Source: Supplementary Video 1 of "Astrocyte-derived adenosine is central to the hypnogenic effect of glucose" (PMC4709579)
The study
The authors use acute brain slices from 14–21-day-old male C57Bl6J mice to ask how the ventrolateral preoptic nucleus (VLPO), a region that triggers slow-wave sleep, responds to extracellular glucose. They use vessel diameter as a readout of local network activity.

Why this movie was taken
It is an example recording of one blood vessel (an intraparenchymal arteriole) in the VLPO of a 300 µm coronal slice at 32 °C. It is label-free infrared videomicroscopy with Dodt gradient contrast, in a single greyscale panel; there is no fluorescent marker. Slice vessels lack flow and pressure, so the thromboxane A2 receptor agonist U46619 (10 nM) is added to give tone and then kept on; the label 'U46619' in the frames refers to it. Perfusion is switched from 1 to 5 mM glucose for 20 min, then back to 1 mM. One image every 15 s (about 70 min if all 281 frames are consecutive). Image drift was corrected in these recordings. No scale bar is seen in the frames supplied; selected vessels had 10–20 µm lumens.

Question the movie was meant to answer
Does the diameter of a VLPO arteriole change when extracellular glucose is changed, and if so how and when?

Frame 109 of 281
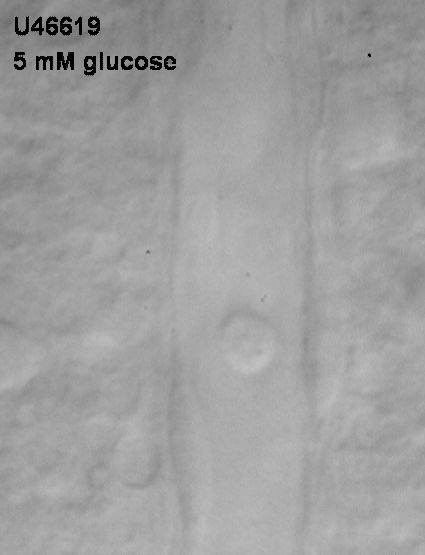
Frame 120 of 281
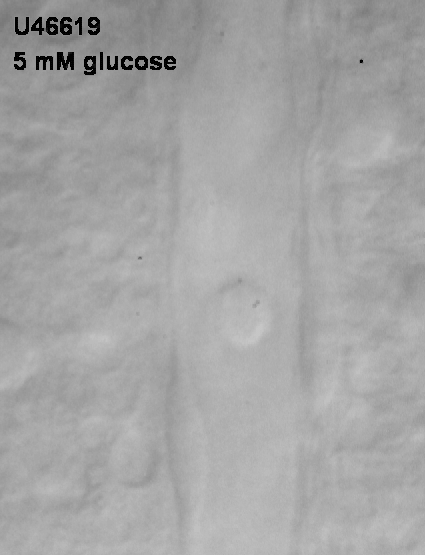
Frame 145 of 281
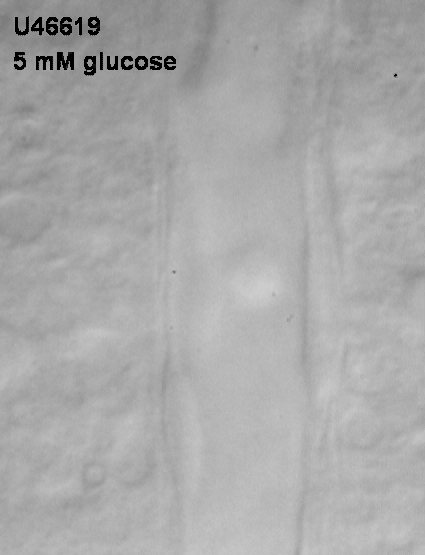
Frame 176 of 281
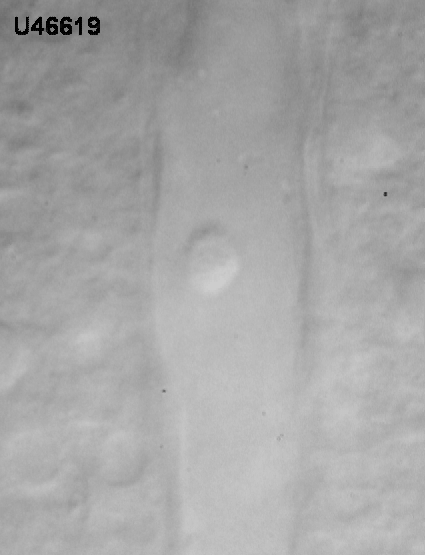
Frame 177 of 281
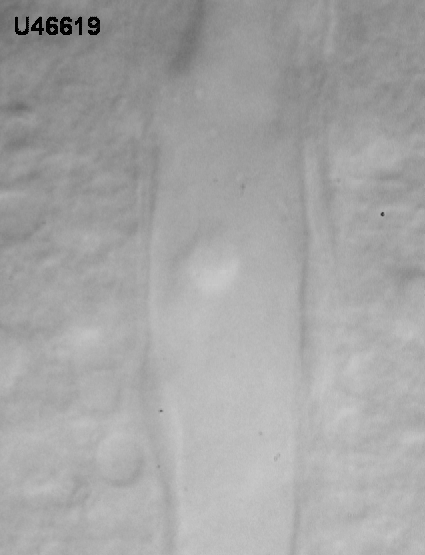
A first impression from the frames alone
Slow, reversible dilation that lags the glucose step and outlasts it. Frames: the lumen holds its U46619 tone for about the first 10 min of 5 mM glucose and is wider by frames 145-153. It is widest at about frames 177-201, after the glucose label has gone, and narrows again by frames 233-257 with U46619 still on. Inference: reversal argues against simple loss of agonist response, and the lag fits an accumulating dilator from glucose-sensing neurons or astrocytes better than a fast direct effect on muscle. Focus cannot explain all of it: frames 201 and 257-265 show the same neighbouring cell outline and dark wedge, yet the lumen is clearly narrower in the later pair. Slow bath and tissue exchange remains an alternative for part of the lag.

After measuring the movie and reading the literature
Brain arteriole slowly widens with glucose, then narrows
In one slice of a mouse sleep centre, a small artery slowly widens after glucose is raised and narrows after it is lowered; the delay is no longer than that of a drug that contracts vessel-wall cells, so it may be mostly solution exchange, and the paper already plots this time course.

Untested first: the movie has no constant-glucose control, no second vessel, no drug block and no exchange marker. It can show timing and reversal in one arteriole, not cause.

The arteriole does widen and narrow. Matching strips of both walls at up to nine heights, without drawn lanes, it is wider at 8 of 8 heights from frame 75 to 117, wider at 9 of 9 from 145 to 170, and narrower at 9 of 9 from 201 to 230. The same measure finds the expected U46619 constriction at 9 of 9. Tissue on the two sides moves apart and back in step.

Focus changes a lot. The refocus at frames 176-182 precedes the apparent peak, and strips could not be matched across it, so peak height and time are unsafe. The reversal is safe: frames 201 and 230 keep tissue correlation of 0.81-0.88.

The first reading needs two corrections. Most heights are already wider by frames 99-111, 5-8 min into glucose, rather than holding for ten minutes. This is not uniform: tracked traces at the two lower heights stay within about 4% of baseline at frames 110-129, one of them below it, and widths had drifted 2-5% before any drug. And the vessel does not settle at baseline: all four traces end below it, which fits a U46619 contraction still deepening, a drift the authors say they subtract. A narrowing at frames 82-90, at 8 of 8 heights, is unexplained.

The argument from lag fails inside the movie. U46619, which acts on mural cells, takes 5-6 min from its label to narrow the vessel at 9 of 9 heights. The glucose lag overlaps this. Bath and tissue exchange may therefore account for most of it, and lag does not favour an accumulating dilator. In the authors' averaged curve the onset delay and the persistence are also alike, about 5 and 4 min. A slower off-response in this vessel remains possible.

That a glucose-sensing cell supplies the dilator is supported by the paper's drugs, not by the movie: transport, hexokinase and A2A blockers reduce dilation, TTX does not, and adenosine rises in a glia-dependent way. This favours astrocytes over spiking neurons, as drawn in Fig 7.

The source paper cites this video for the reversible dilation and plots the lag, persistence and slow return for seven vessels with controls. The finding is real and already published by its authors.

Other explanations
1. Focus artefact for the whole change: about 4%. For: large z changes; the paper's own method literature warns that focus alters lumen size. Against: 9 of 9 heights narrow from 201 to 230 in a similar plane, and tissue moves too. Focus may well inflate the peak after frame 176.
2. A slow accumulating mediator as main cause of the lag: about 15%. For: still widening at 9 of 9 heights from 145 to 170, and no clear narrowing before frames 186-196, so the off-delay (at least 2.5 min, at most 9) may exceed the on-delay. Against: U46619 lags about as long.
3. Fading of U46619 tone: about 1%. Against: narrowing passes below pre-glucose width in 4 of 4 traces by frames 271-281.
4. Osmotic or non-specific effect of 4 mM glucose: about 3%. No osmotic balancing stated in the Methods read. Against: cortex n = 6 unresponsive, border n = 4 constrict; transport and A2A block.
5. Spontaneous slow vasomotion or baseline drift in this vessel: about 2%. For: drift before any drug, and an unexplained narrowing at frames 82-90. Against: group curve n = 7.

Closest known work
PMC4709579 (opened; source): same phenomenon and same video, time course plotted, mechanism tested. Nothing in the finding is left as new except the in-movie comparison of the glucose lag with the U46619 lag, which is a caution, not a discovery.
PMC8954377 (opened at passages): glucose excites VLPO sleep-promoting neurons; no vessel result in passages read.
PMC9089234 (opened at passages): slice arteriole method; U46619 acts on mural cells; focus changes alter lumen size; no glucose step.
PMC3410924 (opened at passages): cortical slice arterioles under U46619; glucose discussed as shaping PGE2 responses; no glucose-step dilation in passages read.
Six searches, judged from titles and openings, showed no other glucose-step dilation of a hypothalamic arteriole.

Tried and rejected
Unconstrained ridge tracking hopped between wall lines and was discarded. Lane-anchored tracking used lanes set by eye and has an edge hop near frame 63 at y250, which makes that trace's baseline unsafe. Chained registration drifted; replaced by direct and multi-lag registration. Strip matching was added as a lane-free count; it failed for 172 to 186.
Narrowing at frames 82-90 is seen at 8 of 8 heights (75 to 88) and as about -2 px in tissue. It starts within about a minute of the label, when a U46619-like delay of 5 min would not yet allow a glucose effect, and texture similarity falls at the same time (0.85). Further tone, focus or disturbance at the switch are all open; not claimed.
An alternative tissue measure, right patch to far-left patch, gives a smaller rise (+5.5 px) and is back to +0.2 by frame 201, so the far tissue does not move simply with the wall.

